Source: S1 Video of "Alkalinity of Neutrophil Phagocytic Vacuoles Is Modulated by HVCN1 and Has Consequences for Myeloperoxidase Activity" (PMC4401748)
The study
The authors use the ratiometric fluorescent pH indicator SNARF to measure pH in single phagocytic vacuoles and in the cytosol of human and mouse neutrophils during phagocytosis, and test what the NADPH oxidase and the proton channel HVCN1 do to it.

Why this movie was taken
It shows the basic assay in normal human cells, with no inhibitor mentioned. Neutrophils purified from peripheral blood sit on a coverslip, their cytosol loaded with SNARF. Heat-killed, opsonised Candida albicans, also SNARF-labelled, are added. One confocal panel (63x oil objective) combines two emission bands, 560-600 nm and above 610 nm. Hue reports pH: a larger share of the longer band means more alkaline, and the caption of a companion movie reads red particles as alkaline. The methods give 37°C and one image per minute for 30-60 min for time courses; the exact length of this movie is not stated. No clock or scale bar is visible in the frames shown.

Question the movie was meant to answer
Does pH change in the vacuole and in the cytosol when a human neutrophil takes up Candida, in which direction, and how soon?

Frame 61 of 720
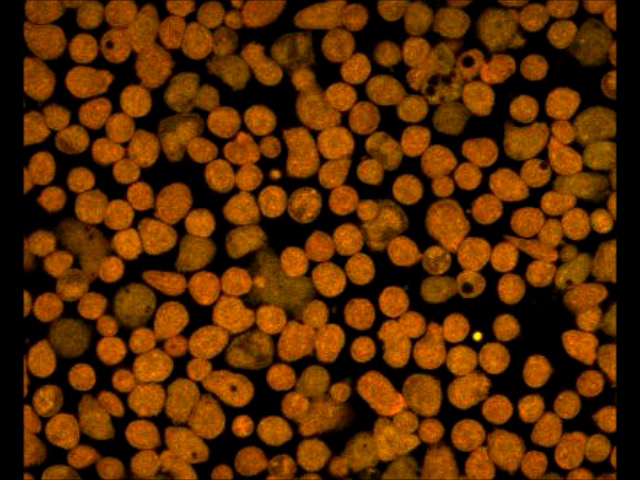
These are human neutrophils, blood phagocytes that bind opsonised Candida through Fc and complement receptors, wrap membrane around it and seal it in a vacuole. Granules then fuse with the vacuole, and the NADPH oxidase assembles on its membrane. The oxidase passes electrons from cytosolic NADPH to oxygen inside, leaving protons in the cytosol, while superoxide chemistry consumes protons in the vacuole. HVCN1 lets protons follow the electrons, compensating charge; acidic granule contents and proton pumping push vacuolar pH down. SNARF on the yeast and in the cytosol reports the balance on each side.

Most neutrophils appear to be at rest: they are rounded, with a fairly uniform SNARF ratio across the cytosol. Some are elongated or have blunt protrusions, suggesting that they are polarising or crawling. A small, intensely labelled particle, probably a Candida, lies free between cells, with no cell yet around it. Its ratio leans toward the shorter band compared with the cytosol, but yeast-bound and cytosolic dye may calibrate differently, so this is only its starting value. A few cells contain round, dye-excluding vacuoles without visible labelled yeast, and some are dim with a shifted ratio, perhaps damaged or poorly loaded. This single frame cannot reveal a pH response.

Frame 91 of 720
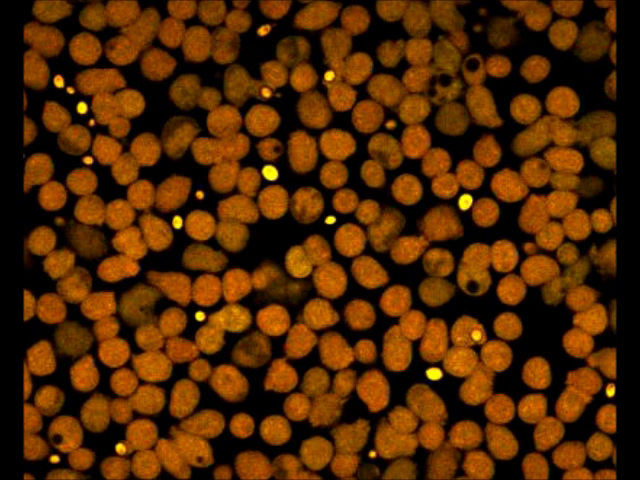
Opsonised Candida are now reaching the neutrophils, and the first uptake is visible. The neutrophil beside the yeast noted earlier first extended a thin process to it, probably actin-driven and triggered by Fc and complement receptors. That yeast now lies within the cell's outline, presumably in a new vacuole, although one optical plane cannot prove it is sealed. Its SNARF ratio is still close to that of the free yeast. It leans only slightly toward the longer band, and overlapping cytosolic signal could explain that much, so uptake comes before any clear pH change here. Some small free particles also look shifted, partly because the brightest yeast are clipped in the display and appear more short-band than dimmer ones.

A few neutrophils, including two close to a free yeast, have moved toward the shorter band, suggesting that their cytosol is acidifying. Oxidase activity would leave protons there, but no yeast is visible inside these cells, so ingestion outside this plane or another stress remains possible. Most other cells keep their resting ratio.

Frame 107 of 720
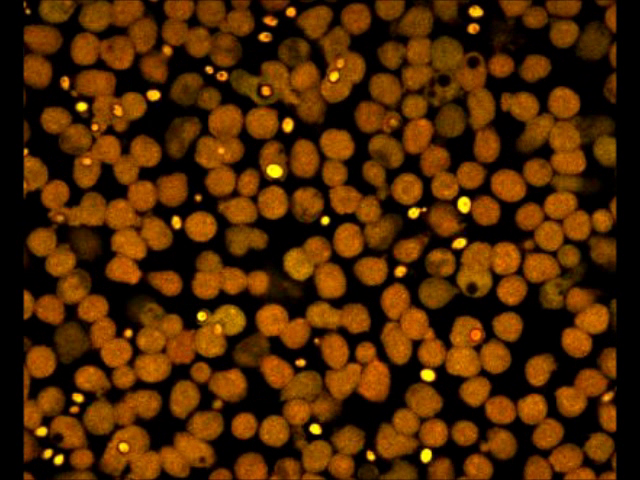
Uptake is now spreading through the neutrophils, and the vacuole response looks clearer. In one neutrophil that already held a yeast, the particle's SNARF ratio moves strongly toward the longer band and now exceeds that of the surrounding cytosol, so cytosolic overlap alone cannot easily explain it. This fits net alkalinisation, probably because oxidase chemistry consumes protons faster than granule contents, proton pumping and HVCN1 supply them.

More yeast have arrived, and several lie within cell outlines at different stages. Two just-engulfed yeast, a large one and one ringed by a dark halo, keep nearly the free-yeast ratio, suggesting that the shift follows engulfment. One neutrophil with a low-ratio cytosol now extends a thin cup around its neighbouring yeast. Its cytosol had shifted before this cup formed, so that vacuole cannot be the cause. One apparently free yeast also shifts modestly, so not every particle change reports a vacuole. Most cells without yeast remain unchanged.

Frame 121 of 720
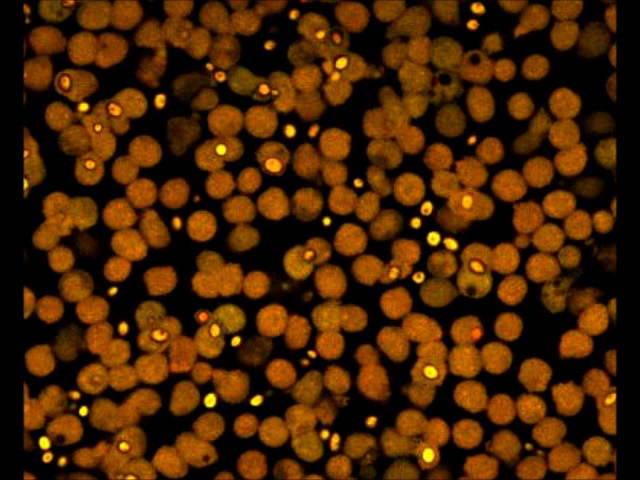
Phagocytosis is now widespread, and vacuolar pH is diverging from yeast to yeast. The yeast that the low-ratio neutrophil was cupping has swung from the free-yeast ratio to a strong long-band shift, within a single image of the series. The large engulfed yeast that had kept its starting ratio is beginning to move the same way, though its ratio still lies within the range of dimmer free yeast. The swing follows engulfment, strengthening the case for net vacuolar alkalinisation, probably by oxidase-driven proton consumption. The yeast that shifted earlier stays high, so its change looks sustained.

Other yeast now sit inside cell outlines with dark rims, the dye-poor gap expected of a vacuole around its particle. Two of them, just taken in, remain near the free-yeast ratio, as do many free yeast. That suggests a lag between uptake and alkalinisation, perhaps while oxidase assembles, and unequal activity between vacuoles.

The cytosol shows no consistent shift in feeding neutrophils: most keep the resting ratio, suggesting that buffering and proton export largely cope with the released protons.

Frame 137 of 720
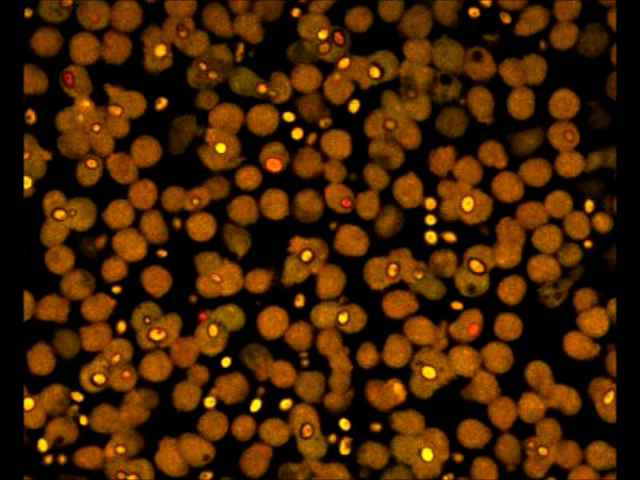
Alkalinisation is now spreading through the vacuoles, one at a time. The large engulfed yeast that had moved partway now shows a strong long-band SNARF ratio, and a rimmed yeast in another neutrophil makes a similar swing. A strongly shifted particle also appears in a neutrophil that showed none before. The yeast that shifted earlier stays high, so oxidase-driven proton consumption probably still outweighs proton supply there.

Neutrophils are also gathering around yeast, becoming ruffled and elongated as actin probably drives their crawling and engulfment. Several yeast at the contact between two or three cells keep nearly the free-yeast ratio despite dark rims. Their vacuoles may be unsealed or lack strong oxidase activity.

The cytosol around several of these yeast now leans modestly toward the shorter band, suggesting mild acidification as the oxidase leaves protons behind. This qualifies my earlier note of no consistent shift, although many cells without visible yeast keep their resting ratio.

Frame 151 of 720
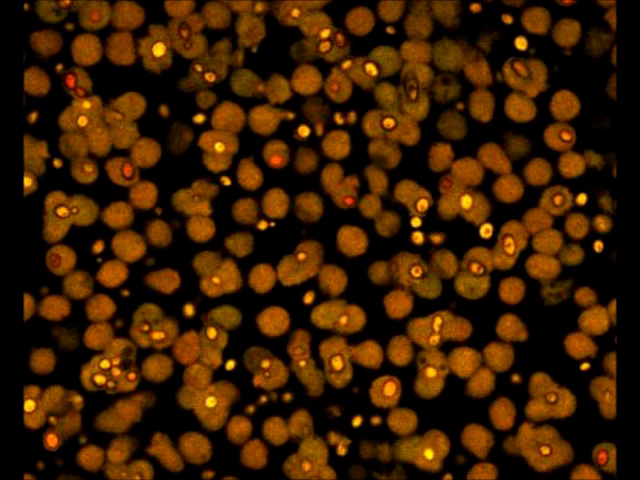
Engulfment is outrunning alkalinisation. Many more neutrophils now hold a yeast, and one tight group has gathered several. A neutrophil that had a yeast at its edge has rounded up around it, yet that yeast's SNARF ratio has hardly moved, so enclosure again comes before a clear pH change. Several yeast at contacts between cells also remain in the free-yeast range. They lean slightly toward the longer band, but free yeast do the same as the focal plane drifts and particles dim, so I do not count this as alkalinisation. This fits a delay while vacuoles seal and the oxidase probably becomes active. Strongly shifted particles also appear in neutrophils that showed none before.

Two early responders remain high, consistent with continuing proton consumption. Another yeast looks weaker and one strongly shifted particle has vanished, but movement out of the optical plane could explain both. One elongated vacuole now has a wide dye-poor space around its yeast, possibly from swelling. The cytosol shows no clear further change.

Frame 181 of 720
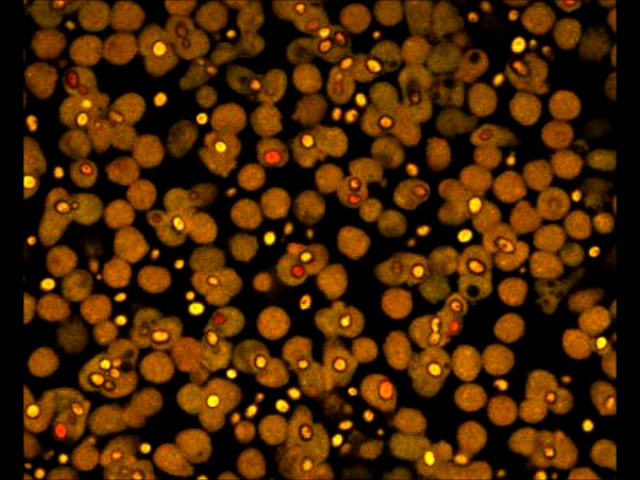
Single neutrophils now run vacuoles at different pH, so alkalinisation appears to be controlled vacuole by vacuole. One neutrophil holds two rimmed yeast, one strongly shifted to the longer SNARF band and one much less so. Since they share a cytosol, the difference probably reflects vacuole age, sealing or local oxidase activity. In the neutrophil that had just rounded up around a large yeast, that yeast now shifts from near the free-yeast range to strongly long-band, so here the response follows enclosure by an image or so. Proton consumption there now outpaces supply.

Strong responders also appear in clusters that showed none before, while the joined pair of yeast in one of these clusters remains near the free-yeast ratio. Several earlier responders are gone from view, but a slight focus change could explain this, so I do not read it as recovery.

The low-ratio neutrophil beside this group shows its dye-excluding vacuole sharply again. It had that vacuole before any yeast arrived, so this is not a new phagosome. Feeding cells still lean modestly acidic in the cytosol; most neutrophils without visible yeast do not.

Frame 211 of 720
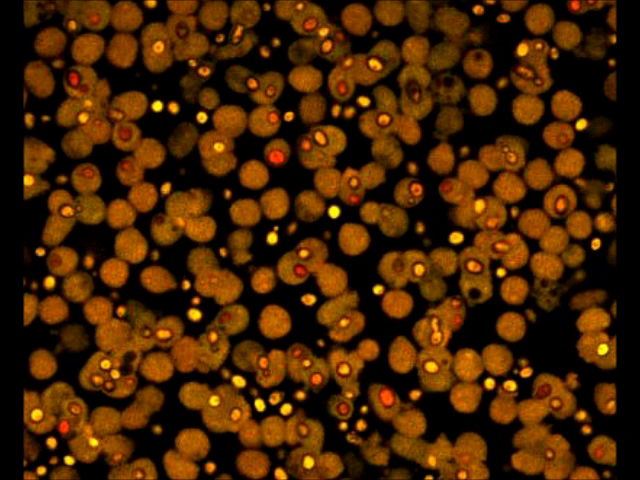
Alkalinisation is still recruiting vacuoles one by one, and the early ones are holding it. The neutrophil with a partway-shifted yeast right of and above the centre swings it to a strong long-band SNARF ratio and keeps it shifted. In the group below the centre, a rimmed yeast comes into view mid-interval and moves clearly above the free-yeast range, beside another shifted yeast that dims. The large engulfed yeast in the once-rounded neutrophil stays strongly shifted while its cell elongates, fitting continued oxidase proton consumption rather than a brief burst.

Several neutrophils that showed no vacuole before now hold shifted, rimmed yeast; these may be new uptakes or have moved into the plane. Yet other rimmed yeast, including the joined pair and most of the several yeast in the tight cluster, stay near the free-yeast ratio throughout. A simple short lag therefore looks insufficient: some vacuoles are probably unsealed or have proton supply matching consumption.

Some shifted yeast are dim, perhaps from focus or oxidants damaging the dye, so I read their ratios cautiously. The cytosol shows no clear further change.

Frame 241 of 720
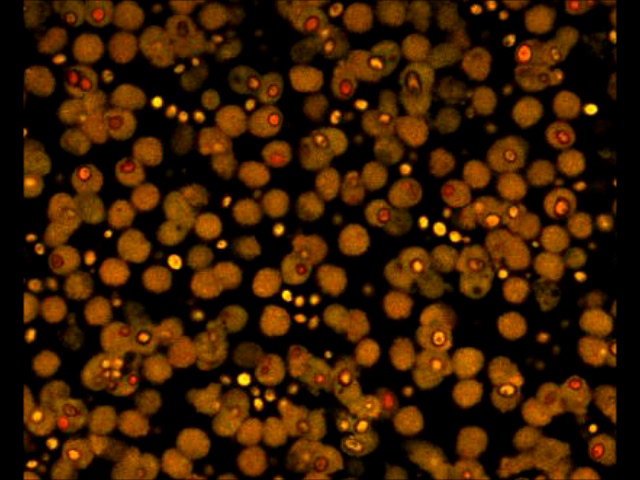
Alkalinisation can follow engulfment quickly. In the neutrophil group at the upper right, a yeast still at the edge of the cells when the interval starts is enclosed by the next image, with its SNARF ratio still in the free-yeast range. One image later it has swung strongly to the longer band. This repeats the time course of the first responders, and oxidase assembly or vacuole sealing probably sets the short lag. A small neutrophil right of centre shows a newly visible yeast that moves from partway to strongly shifted over a single image. In one cell at the upper left, the second of two shifted yeast, already dimly visible before, brightens beside the early responder, and other shifted vacuoles persist.

Recruitment continues: below centre, a neutrophil elongates toward free yeast and joins them, while another at the lower right encloses a yeast that keeps nearly its starting ratio.

The neutrophil with the large alkaline yeast thins and loses most of its visible cytosolic signal, while the yeast dims but stays shifted. Leaving the focal plane or dye leakage from a damaged cell could explain this. Cytosolic pH shows no clear wider change.

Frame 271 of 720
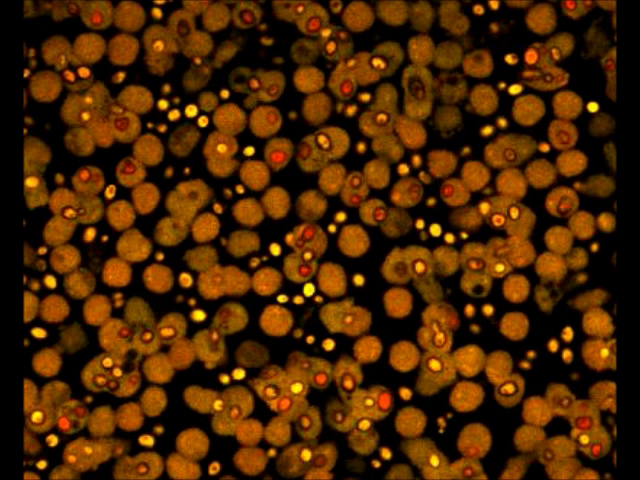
Neutrophils are now clustering to feed, and newly taken yeast continue to join the alkaline vacuoles. Below centre, elongated cells close around the free yeast they were approaching and merge into a tight group. One yeast there moves from partway toward a strong long-band SNARF shift, while a rimmed neighbour and a brighter yeast stay near the starting ratio, so shared contact does not synchronise the vacuoles.

Many yeast and vacuoles appear together late in the interval, probably because the focal plane shifted, so I do not count them all as new uptake. One strongly shifted yeast above centre fades and returns, supporting focus as a cause of earlier disappearances.

The large yeast whose cell lost cytosolic signal brightens, stays alkaline, and now lies at the edge of an adjoining neutrophil whose cytosol reaches around it. That neighbour has probably taken the yeast over, but cells overlapping in depth, or the original cell returning to focus, could look the same. In an upper-left neutrophil, the strongly shifted pair looks less shifted, though still above the free-yeast range, as focus changes; reversal or different yeast in plane is also possible. The cytosol shows no consistent further shift.

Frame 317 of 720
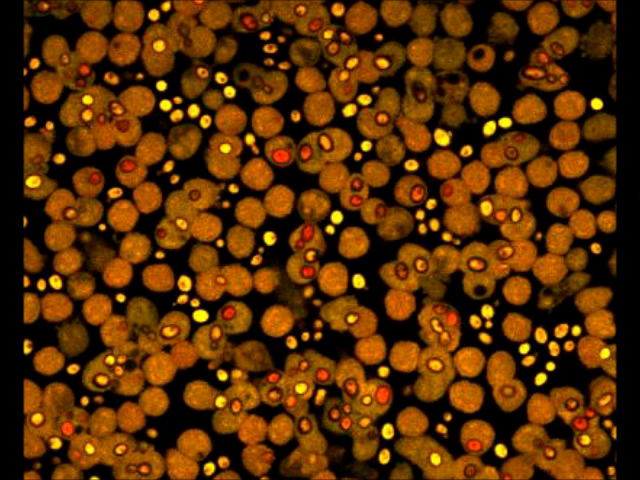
The alkaline vacuoles are holding their pH while a few more join them. In the feeding group below centre, the small neutrophil beside the large, persistently alkaline yeast had only a dim yeast. A strongly long-band yeast then appears at its edge, and the cell now shows three rimmed, shifted yeast. This suggests that one neutrophil can fill and alkalinise several vacuoles, although some may have entered from another plane. The group's brightest yeast, like the joined pair in the cluster to its upper right, still resists the full swing.

Many strong responders and free yeast sharpen together only at the end, so refocusing probably explains much of the apparent increase. Right of centre, a neutrophil's dye-poor space now shows a shifted yeast; some seemingly empty vacuoles I noted earlier may likewise hold yeast out of plane.

Feeding neutrophils keep their slightly short-band cytosol and most others their resting ratio, consistent with buffering and proton export limiting cytosolic acidification.

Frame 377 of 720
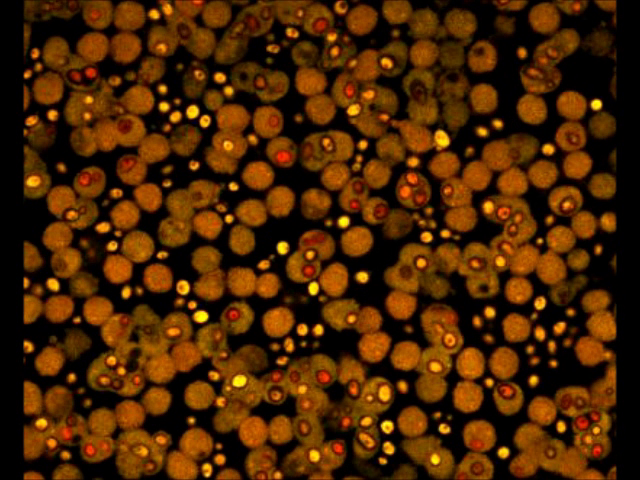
Vacuolar alkalinisation proves reversible in at least one place. The large yeast at the edge of the feeding group below centre, which I called persistently alkaline, falls back to nearly the free-yeast SNARF ratio early in the interval, passing through an intermediate ratio, and stays there. It keeps its place and size, so a different yeast drifting into plane is unlikely. Its oxidase may have stopped, letting proton supply win, or its vacuole may have opened to the medium. The probable change of host cell could have weakened the vacuole, although the yeast stayed alkaline within its new neighbour's outline for several images first.

Elsewhere recruitment continues. A neutrophil right of this group swings its single yeast from weakly to strongly long-band, and a lower-left one does so late. Several neutrophils now hold two or three shifted yeast, notably one right of centre. The streaky pair in a cell near the centre dims while staying shifted, perhaps from oxidant damage to the dye or focus. Cytosolic ratios show no clear wider change.

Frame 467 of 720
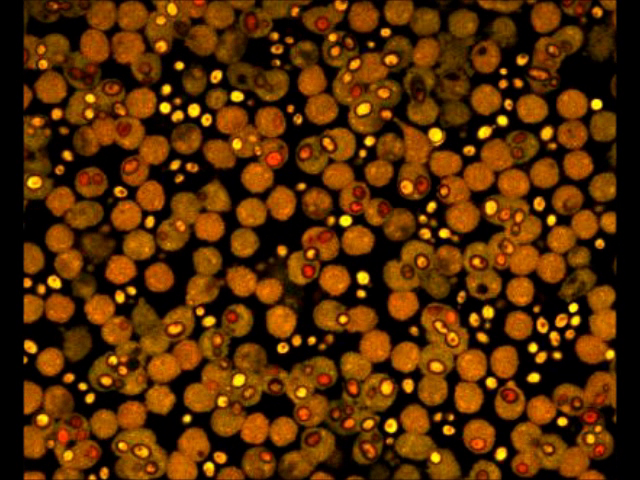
Engulfment continues, but the vacuoles are settling into a mixed state rather than all alkalinising. At the upper left, two neutrophils each draw in a yeast that starts near the free-yeast SNARF ratio. Dark rims form, and within a few images both yeast move to the longer band, so new vacuoles still respond promptly. In the feeding group below centre, another yeast also becomes strongly shifted.

Holdouts persist beside them. Near the centre, one strongly shifted yeast holds its ratio throughout, while the rimmed yeast touching the same cell stays near the free-yeast ratio. To their lower right, a rimmed yeast held between two neutrophils since early in the series still hardly shifts. Delay alone is a poor explanation for such holdouts; incomplete sealing or weak oxidase activity is more likely.

In the opposite direction, the neutrophil right of centre that held several shifted yeast sees one of them slide back toward the free-yeast ratio late in the interval, beside a companion that stays shifted. It remains in place, so proton supply has probably overtaken consumption in that vacuole alone.

Many feeding neutrophils remain more short-band than most cells without visible yeast, suggesting mild, sustained cytosolic acidification.

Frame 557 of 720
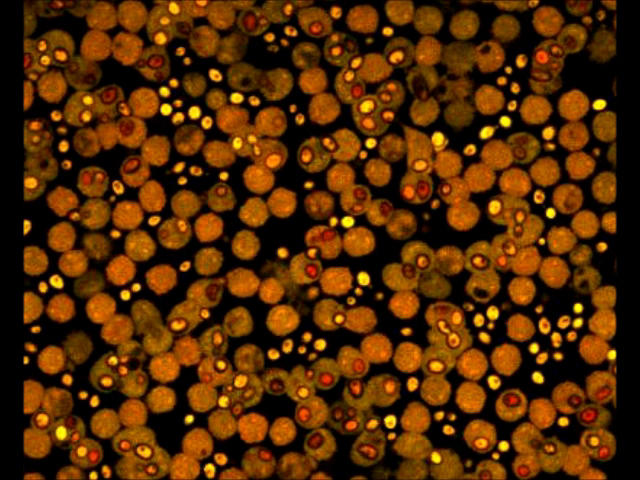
Several long-alkaline vacuoles are losing their alkalinity while others gain it, so proton supply and consumption continue to shift vacuole by vacuole. In the upper-middle cluster, a yeast that had been strongly shifted for many images slides gradually back toward the free-yeast SNARF ratio while remaining in place. At least three others also fall: two in neutrophils right of and below the centre, and one at the lower left that drops within a single image and stays low. A sudden drop suggests a leaking or opened vacuole; a gradual one fits waning oxidase activity. The focal plane shifts briefly midway, but the lower ratios remain after focus returns.

Right of centre, the yeast that had slid back regains a partial shift in place, so the balance can tip both ways in one vacuole.

Uptake continues too. Below and left of centre, a neutrophil stretches to meet its yeast-bearing neighbour and gains a dim, long-band vacuole. Above it, a pointed neutrophil rounds up with a rimmed, partly shifted yeast, after a dim vacuole appeared at its contact with another cell. The early responder near the centre stays strongly alkaline, and cytosolic ratios show no clear wider change.

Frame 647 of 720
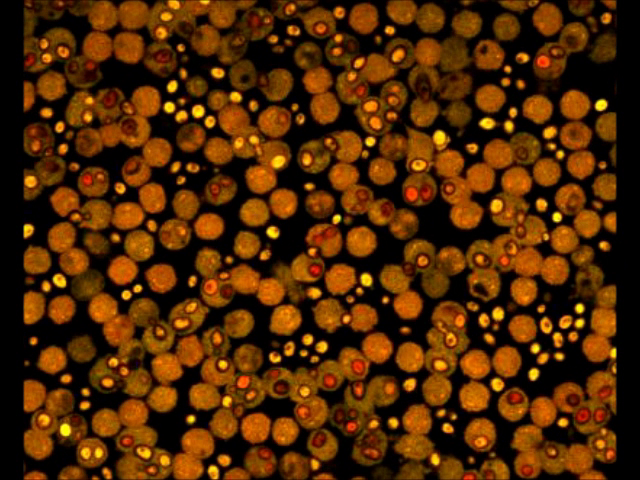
Neutrophils are loading several vacuoles each, and alkaline and non-alkaline ones still coexist. A small neutrophil left of centre and above the midline, which held one shifted yeast, gains a second, stretches toward a free yeast touching its tip, then rounds up with at least two long-band yeast. The free yeast disappears from the tip, probably engulfed, though it could have left the plane. Below it, a neutrophil with one dim shifted vacuole gains a second, which brightens and stays strongly shifted. At the lower right, a cell's single alkaline yeast is joined by another.

In the feeding group below and left of centre, a yeast that had long kept nearly the free-yeast SNARF ratio moves steadily to the longer band while staying in place. This is a clear case of delayed alkalinisation, probably when oxidase activity or sealing finally arrives. To its left, a stretched neutrophil rounds around a rimmed yeast that barely shifts.

In a lower-left neutrophil holding two yeast, the strongly shifted one falls back over several images to the free-yeast ratio of its companion, suggesting waning oxidase or a leaking vacuole. The right-of-centre yeast that had partly recovered becomes strongly shifted again. Cytosolic ratios show no clear wider change.

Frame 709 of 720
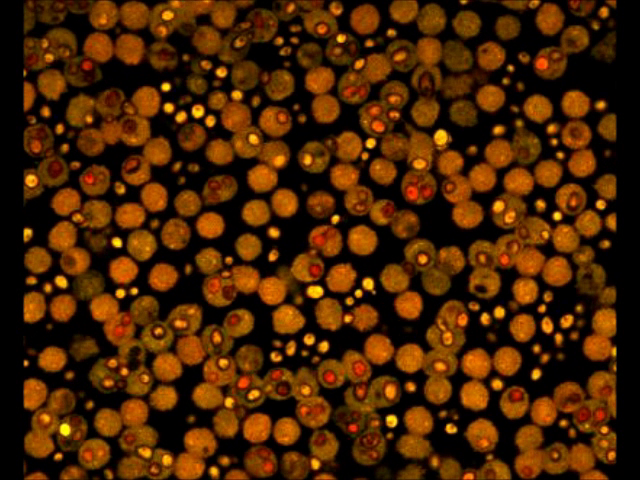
Vacuoles are still switching to alkaline this late, and some now do so together. In a neutrophil at the lower left, two engulfed yeast begin near the free-yeast SNARF ratio and both move well toward the longer band, one slightly ahead of the other. One of them had been strongly shifted before and lost it, so the same vacuole can alkalinise again. A shared cue from their cell probably set that timing. Two yeast in an upper-middle cluster also end strongly shifted, whereas the yeast near them that had slowly lost its alkalinity stays near the free-yeast ratio. These late swings weaken my view that delay is a poor explanation for holdouts, although other rimmed yeast still barely shift.

The paired alkaline yeast right of centre keep their shift, fitting sustained or renewed oxidase activity. Free yeast dim and several vacuoles sharpen at the end, so a focus change could explain the long-band yeast newly visible in other cells. The cytosol shows no clear further shift, consistent with buffering and proton export.

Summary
Neutrophils bind opsonised Candida, wrap it in membrane and seal it in a vacuole. There, the NADPH oxidase moves electrons inward, leaving protons in the cytosol, while superoxide chemistry consumes protons in the vacuole. HVCN1, granule contents and proton pumping supply protons, so vacuolar pH reflects the balance.

At frame 61 most neutrophils are rounded with a uniform cytosolic SNARF ratio, and one probable yeast lies free. Uptake is visible by frame 91, before any clear pH change. By frames 107-121 some engulfed yeast shift strongly to the longer band, and by 137-241 many neutrophils hold such vacuoles. Cells cluster and gather several yeast each, with alkaline and barely shifted vacuoles side by side. From about frame 331 some vacuoles return toward the free-yeast ratio, several of them between 467 and 617, and at least two later become alkaline again. New vacuoles still become alkaline through frame 709. Feeding cells' cytosol leans modestly toward the shorter band from about frame 137. Most neutrophils without visible yeast keep their resting ratio.

The file shows 44 successive images, each held for about 15 frames. If they were taken once a minute, as the methods suggest, the series lasts about 43 minutes.

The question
The movie answers partly. For the vacuole, the direction is fairly clear: many engulfed yeast become alkaline, while most free yeast keep roughly their starting ratio (compare frames 61, 137, 241 and 709). In the vacuoles where uptake itself is seen and a response follows promptly, the shift comes one to three images after enclosure, probably one to three minutes: a yeast being cupped at frame 107 is strongly shifted by 121, and one at a cell's edge at 211 is enclosed by 227 and strongly shifted by 241. Others wait many images or never shift visibly. Many shifts last, but not all. Other work with the same assay gives human neutrophil vacuoles a mean pH of about 8.5, held for up to 30 minutes (PMC6405516).

For the cytosol, the evidence is weaker. Late in the movie feeding cells are slightly more short-band than resting ones, by about 0.02-0.03 in the long-band share, but early the difference is barely measurable and some cells had low ratios before visible uptake. Hue without calibration gives no pH values, the brightest yeast are clipped in the display, and focus drifts, so only strong shifts are safe to read. This movie alone cannot show that the oxidase or HVCN1 is responsible. In the companion movie where the oxidase inhibitor DPI is added, strongly shifted yeast become scarce afterwards, which supports the oxidase.

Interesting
1. Vacuoles sharing one cytosol differ, as in the two-yeast neutrophil at frame 181. Sealing or oxidase assembly may be local to each vacuole. I am fairly confident of the difference, less of the cause. Testing could combine SNARF with a tagged oxidase subunit and an external dye that enters only unsealed vacuoles.

2. Alkalinity is reversible. A large yeast falls back between frames 317 and 347, and at least four more between 467 and 617; one right of centre falls by 467 and is strongly shifted again by 617, and one at the lower left falls by 617 and recovers by 677. Oxidase activity may wane and restart, or the vacuole may leak. I am fairly confident of the reversals, because these yeast keep their places and the change outlasts focus shifts; the cause is open. Three-dimensional tracking with a leak marker and timed oxidase inhibition would separate the explanations.

3. The large alkaline yeast at frames 227-271 appears to pass from one neutrophil to its neighbour before it later loses its alkalinity. Release and re-uptake is known from the companion HVCN1-knockout movie. Confidence is low to moderate, since overlapping cells in one plane could look the same. Labelling neutrophils with two dyes and imaging full stacks would show whether normal cells hand over yeast and whether that resets the vacuole.

